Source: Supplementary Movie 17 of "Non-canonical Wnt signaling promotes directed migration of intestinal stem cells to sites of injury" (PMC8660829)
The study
The authors image live, whole-mount fly intestines ex vivo to follow the behaviour of ISCs at rest and after gut damage (bacterial infection or laser ablation), and test the part played by non-canonical Wnt signalling, including the receptor Otk and the intracellular protein Dsh.

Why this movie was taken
It belongs to the overexpression experiments. The gut, from an adult female, is unchallenged and undamaged. ISCs overexpress either myc-tagged Dsh or GFP-tagged Otk; the text cites this movie for both, and the available description does not say which is shown. The single greyscale panel most likely shows LifeAct-GFP, a marker of filamentous actin expressed in ISCs; the paper says the Otk-GFP signal is too weak to see without an antibody. The posterior midgut was imaged live at 10-min intervals. The printed clock (hours:minutes:seconds) runs from 00:00:00 to 02:20:00 over 15 frames. No scale is given for this file.

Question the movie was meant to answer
In an undamaged gut, what do the actin and the outline of ISCs overexpressing this protein do over time, if anything?

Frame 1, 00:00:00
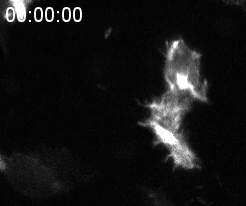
The posterior midgut of an adult fly is a single-layered epithelium of large absorptive enterocytes and scattered enteroendocrine cells, renewed by small ISCs lying basally, against the basement membrane and visceral muscle. Here only the ISCs, and perhaps recent daughters that inherited the marker, are visible, so the dark surroundings are unlabelled tissue rather than empty space. In undamaged guts, ISCs are generally compact and mostly stay put. In vertebrates, PTK7, the relative of fly Otk, forms a complex with Frizzled and Dishevelled, the counterpart of Dsh (PMC4091708), and in human cancer cells Dishevelled can activate RhoA, which controls actin, through Daam1 (PMC3360006). Whether Otk and Dsh work this way in ISCs is what the study tests; this experiment asks whether raising one of them is enough to mobilise ISC actin without injury.

Already at the start, these cells look far from smooth and compact. A chain of probably two or three touching cells carries thin, filopodium-like spikes, the longest reaching out from the middle and lower cells over neighbouring, unlabelled epithelium. If the marker is LifeAct-GFP, filamentous actin is concentrated in two very bright masses, one near the base of the upper cell and one along the lower cell, with thinner cortical bundles elsewhere. These masses could be contractile or adhesive actin, or overlapping cell bodies. One frame cannot show whether the spikes are growing, retracting or stable, nor whether the overexpression caused them.

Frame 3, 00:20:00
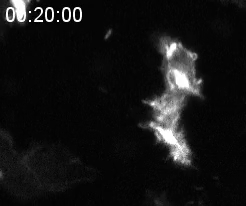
The ISCs keep their chain and their place but rework their edges, with most of the change falling in the second ten minutes. The two main spikes of the middle and lower cells persist at nearly the same sites, so they are probably anchored or rebuilt there rather than brief probes. Around them, the finer spikes flanking the lower cell are largely lost and its far end draws in slightly. The upper cell narrows, its side spike shortens to a stub, and a faint, broad veil appears beyond its tip. A small ring at this cell's shoulder, already faintly present at the start, becomes distinct as the cell's margin draws in to it.

If this is LifeAct, the ring could be a bleb or a curled ruffle, or a separate particle that the cell touches, and the veil a thin lamella. The bright mass in the upper cell also lengthens, so actin may be rearranging there. However, the dim cell nearby changes from a haze to an outline, so a shift in focal depth could account for part of this. No cell has clearly moved away.

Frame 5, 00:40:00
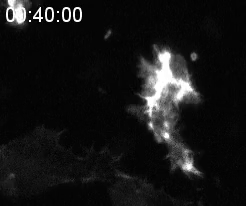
The ISCs move from edge trimming to wholesale reshaping, mostly in the second ten minutes. At first, the middle cell's spike thickens into a bright knob and the upper cell's actin mass spreads toward one corner. Then the upper and middle cells share a thick, branched actin band, their tip draws in, and broad, ragged veils fan out to one side. If the marker is LifeAct, this suggests contraction paired with lamellipodial protrusion, as Rac and Rho signalling could produce, though cells sliding over each other could also build the band. The lower cell's large mass breaks down to small spots while its far end stretches into a point.

The ring stays where it was as the upper cell's edge withdraws past it, so it may be a shed fragment, a bleb on an unseen tether, or an immobile particle the cell had been touching. The earlier spikes now look replaceable rather than durably anchored. The dim cell spreads toward the chain with a filopodia-fringed edge; a nearby speck stays sharp and fixed relative to the ring, making drift or refocusing a weaker explanation.

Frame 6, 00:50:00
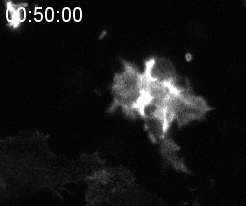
The ISC cluster spreads in two opposite directions at once and becomes broad and flat rather than elongated. On one flank, the veils of the upper and middle cells merge into a wide sheet with pointed corners; on the other, the small projection below the actin band grows into a large, tapering lamella. Meanwhile the cluster's top lowers and the lower cell narrows and dims, losing its bright spots. The whole field shifts slightly, but far less than these edges move.

The thick actin band splits into separate masses, and a fine straight cable now runs toward the lower cell. If this is LifeAct, contractile bundles are probably being dismantled or redistributed while branched actin pushes out the sheets. With two opposing fronts, the cluster looks mobilised but not polarised for travel.

The ring and distant speck keep their spacing, so the ring is not carried by the cluster, as expected of a shed fragment or an independent particle alike. The dim cell retracts its fringed edge, while its neighbour spreads and brightens, so remodelling extends beyond the bright cluster.

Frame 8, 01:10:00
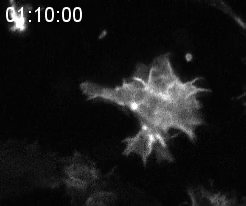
The ISCs convert their dense actin masses into thin, ribbed protrusions on nearly every side, mostly in the second ten minutes. First, the sheet opposite the veils broadens around a long, straight rib while two large masses persist. Then those masses shrink to a couple of dots and fine bundles, the veil flank narrows into a long arm, a pointed lamella rises on top beside the faint dome, which shifts toward the arm, and the broad sheet's margin breaks into curved, filopodium-like spikes. If this is LifeAct, dense contractile or adhesive actin is probably disassembling, which could free subunits for the edges; cells flattening out of overlap would look similar.

The lower cell's thinning is reversed in a new place: the short spikes beside its narrow tail open into a fan stiffened by several ribs, while the tail itself draws back to a dim lobe at the fan's edge. The arm's tip has advanced steadily through both steps, which hints at a leading end, but competing fronts still leave the cluster in place. Dim cells below also change outline and other labelled processes appear at the margins, although focus may contribute there; the ring and speck remain fixed.

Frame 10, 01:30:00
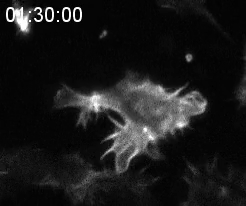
The ISC cluster now favours one axis: the long arm keeps advancing at an even pace, by about a tenth of the starting chain's length every ten minutes, while the pointed lamella on top collapses early to a low, ragged edge. The arm first thins to two bundles, then reopens as a fan, with a bright mass forming behind it and a tuft of fine spikes beside that mass. If this is LifeAct, the mass is probably new contractile or adhesive actin bracing the protrusion, so dense actin is rebuilt as well as dismantled.

The opposite end does not follow. Its spiky margin becomes a smooth, actin-rimmed lobe, which narrows but holds its position, so the cluster is mainly stretching, although its thick body begins to shift toward the arm. The ring and speck stay fixed, ruling out drift.

The lower cell's fan swings toward the arm and grows long ribs and a blunt finger, while a dim cell extends a process toward it. They meet or overlap by the end, but contact cannot be confirmed here.

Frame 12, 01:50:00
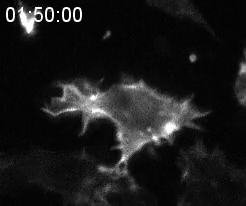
The ISC cluster now looks pulled taut between three protrusive ends. The lower cell's broad fan loses most of its ribs in the first ten minutes, becomes a straight-sided wedge, then narrows to a stalk ending in a small loop and branched foot amid the dim cell's processes. Smooth, actin-lined concave edges now run between the arm and this stalk. If this is LifeAct, such arcs suggest contractile bundles under tension between attached tips, though attachment is inferred and overlap with the dim cell remains possible.

The arm still advances relative to the ring and speck, mostly in the first ten minutes. Its dense mass thins early but is rebuilt, larger, at nearly the same place behind the fan, so a brace there is renewed rather than abandoned, while the fan ends as angular, spiked lobes. The opposite lobe collapses, then spreads again as pointed spikes, while the nearby actin mass enlarges early and persists.

The main body creeps the same way as the arm, by less than the arm's advance. It now appears continuous, with a dim oval interior that may hold a nucleus, so the cell count is uncertain.

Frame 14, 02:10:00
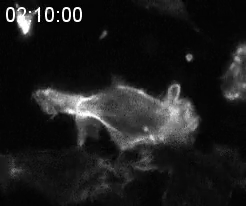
The ISC cluster lets go of its third anchor point and becomes more clearly two-ended. The stalk toward the dim cell thins to a single thread in the first ten minutes and is gone in the second, leaving a blunt corner. This fits a tethered tip releasing under tension, although the thread could have left the focal plane.

The arm first tidies its spiked lobes into a smooth tube lined on both sides by strong bundles. Its tip then advances slightly while actin gathers into a bright collar across its base. If this is LifeAct, the collar could be a contractile arc, or the border between two cells. A process beneath the arm shortens to a frill, then extends again with a faint veil.

The opposite end fills between its spikes into a broad sheet, then thickens into a ruffled lobe with a looped finger, possibly a bleb or curled ruffle, as its bright mass disperses. This end draws in only slightly and the body hardly moves, so in this interval the cluster reworks its two ends rather than advancing. The neighbour at the margin also spreads.

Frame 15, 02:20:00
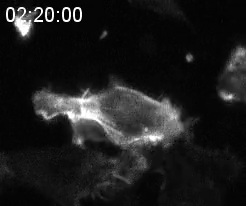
The ISC cluster pulls in its trailing lobe while the arm holds its ground, so it shortens and its centre moves toward the arm, as in the rear-retraction step of a migrating cell. The ruffled lobe opposite the arm withdraws substantially and its looped finger disappears, which suits a transient bleb or ruffle. Faint spikes remain beyond the new edge, possibly retraction fibres or a thin remnant of the sheet. If this is LifeAct, the actin mass growing along the nearby lower border may be contractile or adhesive, but whether it drives the retraction is unknown.

The arm's tip barely advances and its lower edge scallops. The collar at its base persists and broadens, with fine spikes beside it, still fitting either a contractile arc or a cell border. Beneath it, the faint veil fills out into a rounded web between the small process and body.

The ring and speck remain fixed, so the movement is the cells' own. Over 140 minutes, these ISCs rebuilt actin and outline continually without visible division, and the centre of the labelled area shifted by nearly half the starting chain's length, leaving about two-thirds of its original ground. Spreading on one side and retraction on the other account for much of this; attributing it to overexpression requires control guts.

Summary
ISCs renew the fly gut epithelium and, at rest, are usually compact. Actin assembly can push their edges outward while contractile bundles pull them in. Here a chain of probably two or three ISCs starts already spiky, with two dense masses of probable filamentous actin (0:00). It first trims its edges, then reshapes around a thick branched band and ragged veils (by 0:40). The masses largely give way to ribbed protrusions on nearly every side (1:10). One arm becomes dominant; its tip advances steadily from 0:40 to 1:40, by about a tenth of the starting chain's length every ten minutes, then slows. The cluster stretches between three ends (1:50), the stalk toward a dim cell is lost by 2:10, and the lobe opposite the arm retracts by 2:20.

The labelled mass turns its long axis by roughly a quarter turn, covers about 1.6 times its starting area, and ends with its centre nearly half a chain length nearer the arm. Only a third of its original ground is still covered. Its thick body moves less, about a quarter of a chain length after 1:00, so this is slow translocation combined with spreading at one end and retraction at the other.

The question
Without deliberate damage, these ISCs continually extend and withdraw spikes, sheets and a long arm, while dense signal is repeatedly built and dispersed. 0:00 and 0:40 show the reshaping, 1:10 the multidirectional spreading, and 1:50 and 2:20 the elongation and shift along one axis. No division is visible.

The same study's movies give a rough comparison. Two LifeAct ISCs in a resting gut (Supplementary Movie 7) keep about 75-85% overlap between first and last outlines after 150 minutes; this cluster keeps about 17% after 140, close to ISCs in an infected gut (Supplementary Movie 8, about 15%). So these cells remodel more like infected than resting ISCs. This fits an effect of the overexpressed protein but does not prove it: it is one gut per condition, magnification may differ, the comparison guts were treated with solvent, and the protein, Otk or Dsh, is unspecified. The actin reading also depends on the marker being LifeAct, and ten-minute steps and one focal view hide fast events and cell borders.

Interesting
First, a small ring, faint at the upper cell's shoulder from the start, stays in the same place when the cell withdraws by 0:40 and persists to 2:20. It may be a shed, membrane-bound fragment, a tethered bleb or a particle the cell merely touched; low confidence between these. A membrane marker with fast z-stacks would test this.

Second, the cluster's long axis turns from along the chain to along the arm, while one bright dot near its lower edge keeps its place from 1:10 to 2:20 as the body shifts. The turn is clear; its cause is not. The dot may be an attachment to the matrix, and visceral muscle or basement membrane may guide the arm. Labelling integrin, muscle and matrix, then comparing arm angles with fibre directions across guts, would test this.

Third, the chain comes to look like one continuous body with a dim oval interior that may hold a nucleus (1:50), yet a bright collar crosses the arm's base at the end. Cells may have overlapped or changed their junctions; fusion is possible but speculative. I have low confidence in cell number. Nuclear and junctional markers, or multicolour labelling of single cells, would resolve it.

